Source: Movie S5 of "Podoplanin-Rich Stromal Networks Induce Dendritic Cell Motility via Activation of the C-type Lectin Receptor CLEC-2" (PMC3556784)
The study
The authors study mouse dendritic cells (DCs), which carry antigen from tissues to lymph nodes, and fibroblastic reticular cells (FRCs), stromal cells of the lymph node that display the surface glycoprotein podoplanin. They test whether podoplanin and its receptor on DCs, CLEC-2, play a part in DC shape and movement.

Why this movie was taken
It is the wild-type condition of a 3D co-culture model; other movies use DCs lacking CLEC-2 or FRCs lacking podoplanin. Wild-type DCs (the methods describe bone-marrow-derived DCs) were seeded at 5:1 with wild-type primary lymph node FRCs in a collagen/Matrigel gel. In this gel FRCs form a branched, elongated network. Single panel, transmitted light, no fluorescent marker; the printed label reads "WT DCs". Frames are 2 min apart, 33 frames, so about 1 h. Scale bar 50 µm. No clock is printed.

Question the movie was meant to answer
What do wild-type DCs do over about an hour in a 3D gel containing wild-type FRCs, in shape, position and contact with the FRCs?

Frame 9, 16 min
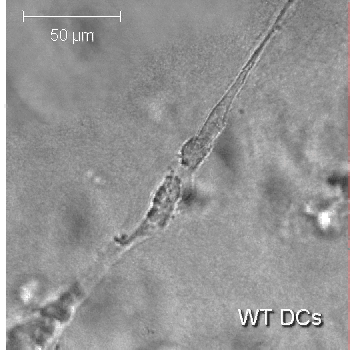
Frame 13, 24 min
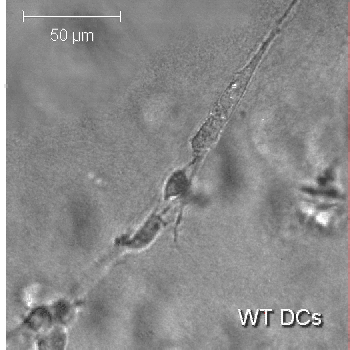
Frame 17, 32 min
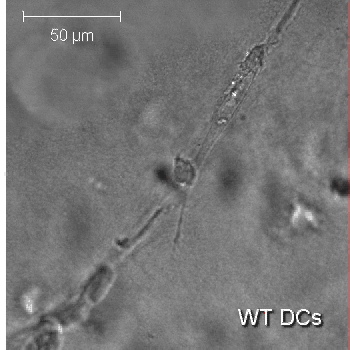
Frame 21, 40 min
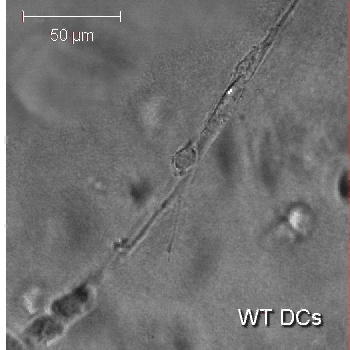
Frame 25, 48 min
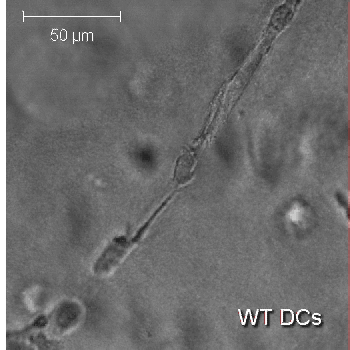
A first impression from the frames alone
A body left where one DC had been is later held against another DC's irregular end, and is mostly gone when that DC leaves. Seen: a dark granular knob remains on the FRC as a DC moves off (10-12 min) and keeps its place while a second DC passes. A third DC comes up from the far cluster, stops with its ragged end against the knob at about 44 min and stays until about 56 min, while the knob looks changed or doubled (52-54 min). The DC's end is smooth at 58 min. It then goes back the way it came, and only a faint patch remains. Inference: one DC may have left membrane or cargo on the FRC and another may have collected it, which would make the FRC surface a drop-off point between DCs that need not meet. Established: migrating cells can shed membrane, and DCs transfer membrane and antigen. The knob could equally be an FRC structure that was flattened or covered.

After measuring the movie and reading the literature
Knob on stromal cell fades after dendritic-cell contact
In one event, a small dark knob on a lymph-node stromal cell stayed in place while dendritic cells passed and was fainter after one had pressed against it for about 12-14 minutes, but a dark body was there from the first frame and a pale knob of similar shape remained, so neither leaving-behind nor pick-up of material is shown.

The tests that the claim needs come first. Whether a DC made the knob, and whether another took it up, cannot be tested: nothing is labelled and there is one plane. Whether the knob was gone at the end could be tested, and it was not. This is one knob and one docking event in one movie.

Dendritic cells crawl along a fibroblastic reticular cell strand past a small dark knob, 6-8 µm wide, that keeps its place within a few pixels for the hour. One DC passes at 8-12 min and another at 24-30 min. A DC then rests against it from 44 to 56-58 min and withdraws. Afterwards it is paler: summed darkness averages 14.8 in the last three frames against 22.5 in eight uncovered or lightly touched frames, and its darkest pixels vanish (24-39 at 30-40 min to 0-1). The adjoining strand keeps its contrast, so this is not a whole-field focus or exposure change.

Yet a pale knob remains. A template of the earlier knob matches the site in 3 of 3 final frames (0.79-0.81; blank-site maximum 0.67), shifted 4-8 px along the strand, with similar area. It had also been pale at 0 and 12 min and recovered.

Nor is leaving-behind shown. A dark body is at the site in frame 1, before the first DC's body crosses, continuous with that cell's tip. Against my own reading, its shape does not match the later knob beyond the blank-site maximum (0.66), so a DC origin at 2-12 min stays open. The docking cell may be the second DC returning, since cells overlap at 38-40 min.

Of three other movies only Movie S4 can test removal. There a body present beforehand has a DC on it for about 14 min and is no fainter afterwards: 12.6-16.5 before, 17.7-20.7 after, by the same metric. In the two knockout movies DCs hardly travel.

My best reading, inferred at about 60%, is a standing FRC or matrix structure flattened, retracted or shifted in depth under a DC. A spike from the same site at 4 and 48 min, beside different cells, favours a property of the site. Deposit with partial pick-up is about 8%.

The passages read of the source paper mention neither, and Fig 6D's tracks omit the docking excursion. The nearest work opened, a migrasome review, already describes bodies left by migrating cells and engulfed by others. All that is left as new is one unlabelled knob that paled after contact.

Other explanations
(1) Remnant of the first DC's tip, not collected, only flattened or moved out of plane: about 20%. For: continuity with that DC at 0-6 min; knob stays when it has gone; poor shape match in frame 1; pale knob remains at 60-64 min. Against: no stalk or break is seen.
(2) Remnant of a DC, partly collected by another (the finding as written): about 8%. For: the same origin evidence, plus fading after a 12-14 min contact and a dark cap on the leaving DC at 58-60 min. Against: knob shape remains in 3 of 3 final frames; caps occur before docking too (38-40 min); the 1 testable other movie shows no removal; the docked DC may be the second DC returning.
(3) Purely optical (local z-shift) as sole cause: about 12%. For: one plane; knob also pale at 0 and 12 min; shape kept while contrast falls. Against: adjoining strand unchanged and the drop lasts three frames.

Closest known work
Nearest opened: PMC11473597 (passages), migrasome review: migrating cells leave vesicles that adhere to cells or matrix and may be engulfed by other cells; monocytes leave tracks of them in chick. Same: body left on a surface, possibly collected. Differs: no DC-on-FRC case in the passages read; here origin and uptake are unshown and the knob is 6-8 µm and irregular. Left as new: only one unlabelled knob on an FRC that paled after a DC rested on it.
PMC4561840 (passages): DC-to-lymph-node-stroma transfer of peptide-MHC-II, exosomes implicated, and DC-DC MHC exchange. Same: DC material can pass to FRCs. Differs: molecular, no visible body or later collection.
PMC9023195, PMC11625823 (search abstracts only): migrasome uptake; monocyte migrasomes with cytokines.
PMC3556784 (source, passages): no report found.

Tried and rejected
Whole-field defocus, lamp drift or exposure: rejected by local-background contrast and the unchanged strand. Repeated frames: none, all differences 6 or more grey levels. Docked DC's dark cap as cargo: rejected, caps occur before docking. Docked-frame darkness as knob growth: rejected, the aperture includes the DC's edge. Kymograph for a dark spot leaving with the DC: at 2 min intervals it does not separate knob from cell edge. Template as proof that the frame-1 body is the knob: failed, 0.66 against a blank-site maximum of 0.67. Marker test: impossible. Background registration unreliable, so positions are uncorrected. Eight searches gave no direct precedent.

